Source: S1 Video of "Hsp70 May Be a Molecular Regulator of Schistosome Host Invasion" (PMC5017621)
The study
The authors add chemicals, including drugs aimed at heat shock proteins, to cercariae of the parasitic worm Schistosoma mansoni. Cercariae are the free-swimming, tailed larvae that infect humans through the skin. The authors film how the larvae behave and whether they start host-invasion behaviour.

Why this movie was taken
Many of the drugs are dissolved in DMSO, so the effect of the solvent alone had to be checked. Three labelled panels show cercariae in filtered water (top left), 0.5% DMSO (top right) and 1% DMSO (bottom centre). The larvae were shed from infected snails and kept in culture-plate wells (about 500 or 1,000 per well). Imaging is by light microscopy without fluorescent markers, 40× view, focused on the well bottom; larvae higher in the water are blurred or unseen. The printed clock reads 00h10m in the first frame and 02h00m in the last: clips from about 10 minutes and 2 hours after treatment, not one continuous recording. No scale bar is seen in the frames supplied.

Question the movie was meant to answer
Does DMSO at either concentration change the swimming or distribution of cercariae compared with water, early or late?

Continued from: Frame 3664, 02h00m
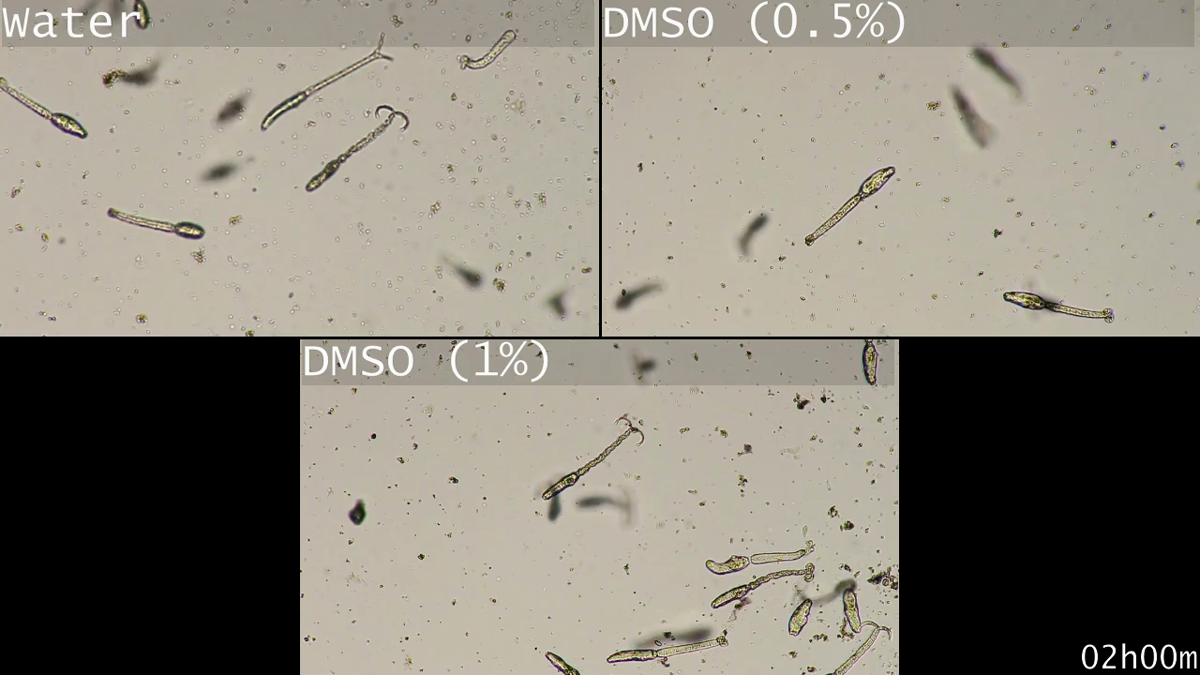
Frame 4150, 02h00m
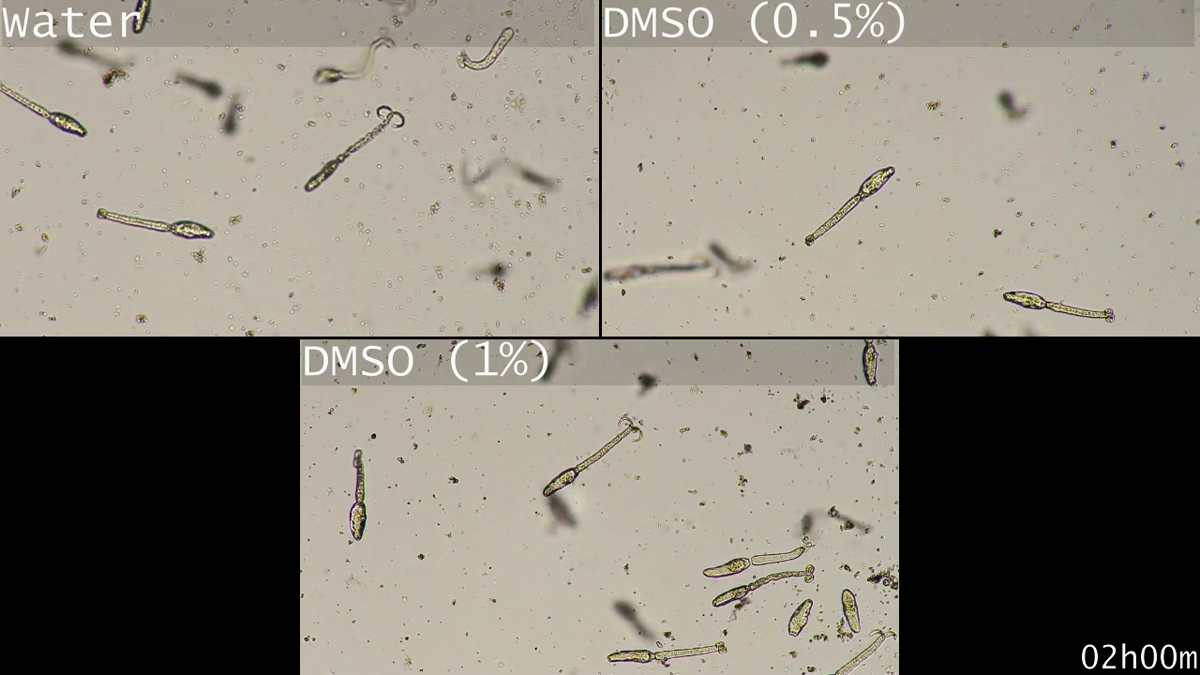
Cercariae in all three conditions still fire tail bursts at two hours, so neither DMSO dose has stopped the tail motor. In 0.5% DMSO, a swimmer near the lower left throws its tail into an S-shaped wave, then straightens and stops close to the bottom. In 1%, a forked swimmer over the bottom cluster alternates bursts with still rests and is beating again at the end, and a larva on the bottom at the lower edge stirs and slips from view. A compact, dark larva in 1% gradually lengthens as its tail comes into view, probably tilting from upright onto the bottom.

In water, the larva beside the curled-fork one draws its body and tail in to about half their length, folding its open fork, and then slowly stretches again, with the tail tip almost fixed. In other work, attached cercariae move their bodies with the tail as anchor (PMC2632657); this may be such a movement.

The separated head in 1% is alive: it curls and re-extends about twice, shortening by roughly a third each time, while its tail only shifts slightly. Two nearby tailless bodies barely move, and the shed tail in water stays put. One beaded tail in 1% becomes smoother, so that beading was probably a reversible contraction.

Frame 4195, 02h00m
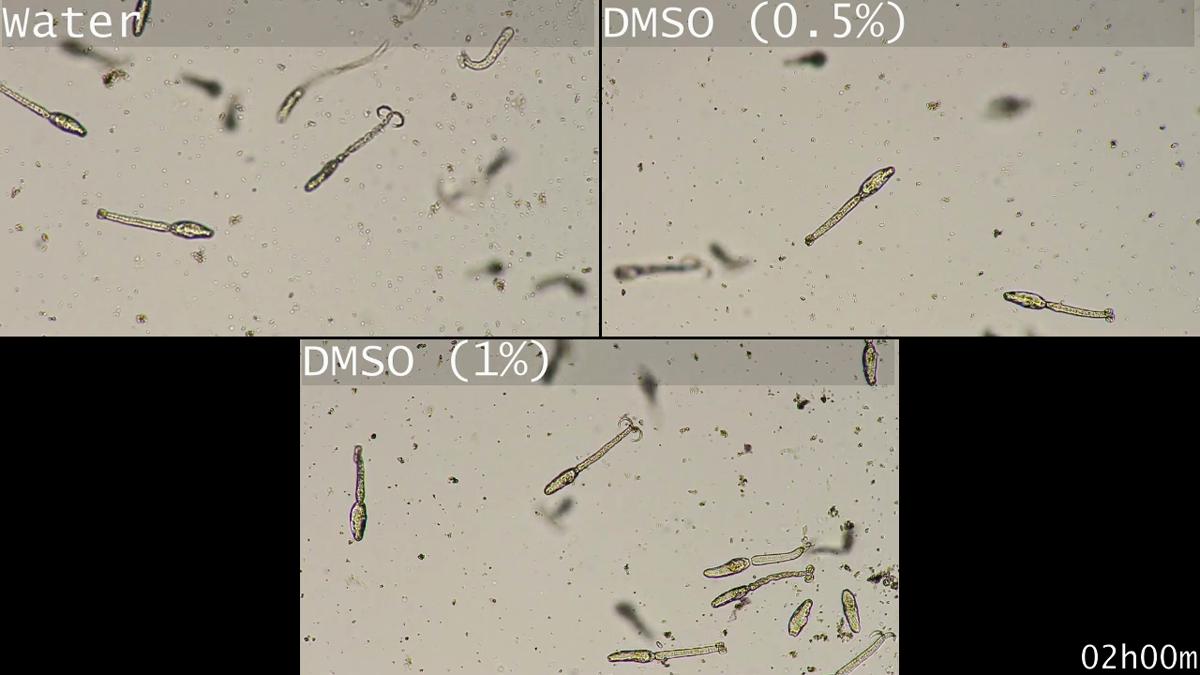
Cercariae in all three conditions are still switching from rest into tail bursts at two hours. In 0.5% DMSO, the compact suspended larva toward the right holds still until the end, then opens abruptly into a longer, smeared shape. In 1%, the compact larva near the upper edge does the same somewhat earlier, so burst initiation survives both doses. In water, the larva beside the curled-fork one passes from slow stretching into a burst: its tail smears into waves and its head swings from side to side, yet it hardly travels, perhaps because its tail tip is still held.

Strong bending persists too. In 1%, a swimmer above the bottom cluster loops and reverses its posture repeatedly but travels little, perhaps because it is hampered by debris or the well bottom. A suspended larva in water also keeps rebending with little net travel, so this is not clearly a solvent fault. A new arrival at the edge of the water field slows into a bent rest.

The separated head and tail and the two tailless bodies in 1% remain, as does the shed tail in water, but no further larva visibly sheds its tail.

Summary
Schistosome cercariae are non-feeding larvae. A tail driven by fast muscle lets them swim in short bursts, separated by passive rests that probably save glycogen. At 10 minutes, larvae in water and at both DMSO doses started and stopped beating independently. Some suspended larvae gradually looked shorter after a burst, probably as they tilted upright to hang. Larvae on the bottom mostly lay still, but some changed head shape, in water as well as in DMSO, and a few launched: one in water and one in 1% DMSO at 30 minutes, and one in 1% at one hour, which swam off with deep, repeated tail strokes. Burst-and-rest cycling continued at 20 and 30 minutes, although suspended larvae in 1% were quiet for the last moments of the 30-minute clip. At two hours, larvae in all three conditions still swam. By then a separated head and tail and two tailless bodies lay in 1%, and a shed tail in water, but no shedding was caught. The title cards hide what happened between clips.

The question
The movie answers largely, for gross effects: neither DMSO dose abolishes swimming, early or late. Bursts appear in every condition in every clip. The area of moving larvae in 1%, a rough measure of activity, was about twice that in water at 10 minutes, similar at 30 minutes and one hour, and about half at 20 minutes and two hours, so there is no consistent direction. Distribution shows no consistent dose effect either. The bottom was crowded in 1% at 10 and 30 minutes, but not at one hour; at two hours it was again most populated in 1%, while 0.5% had fewer bottom larvae than water. In a wider view in another movie from the same study, larvae in water and 1% DMSO stayed spread out through four hours, with overlapping numbers. Modest changes in burst frequency, speed or settling cannot be excluded, because each field is small, loading may be uneven, and swimmers leave view or focus.

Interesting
1. Some larvae had lost their tails by two hours without an added host cue, in 1% and in water. One separated head in 1% curled and re-extended about twice while its tail barely moved. This could be early transformation, ageing or handling damage. I am sure of the separation, but not that DMSO raises its rate. It is far from a full invasion response: in another movie of the study, the drug PES left a dense field of mostly tailless bodies at two hours. Blinded counts in replicate wells, with tests of gland emptying and water tolerance, would help.

2. Bottom larvae stay still much longer than suspended ones, yet some reshape their heads and a few launch. In other work, S. mansoni cercariae spend about half their time attached to the dish (PMC2632657), so this may be active attachment rather than fatigue; one larva in water contracted and later beat its tail with the tail tip almost fixed. Whether they were attached here is a guess. Tracking individuals before and after gentle resuspension would test it.

3. Bottom larvae sometimes contract just as a neighbour beats against or sweeps past them, once in water and once in 1%. This could be a response to touch or water movement, or coincidence. I am only moderately confident; touching resting larvae with a fine probe in each condition would test it, and would show whether DMSO dulls sensation.

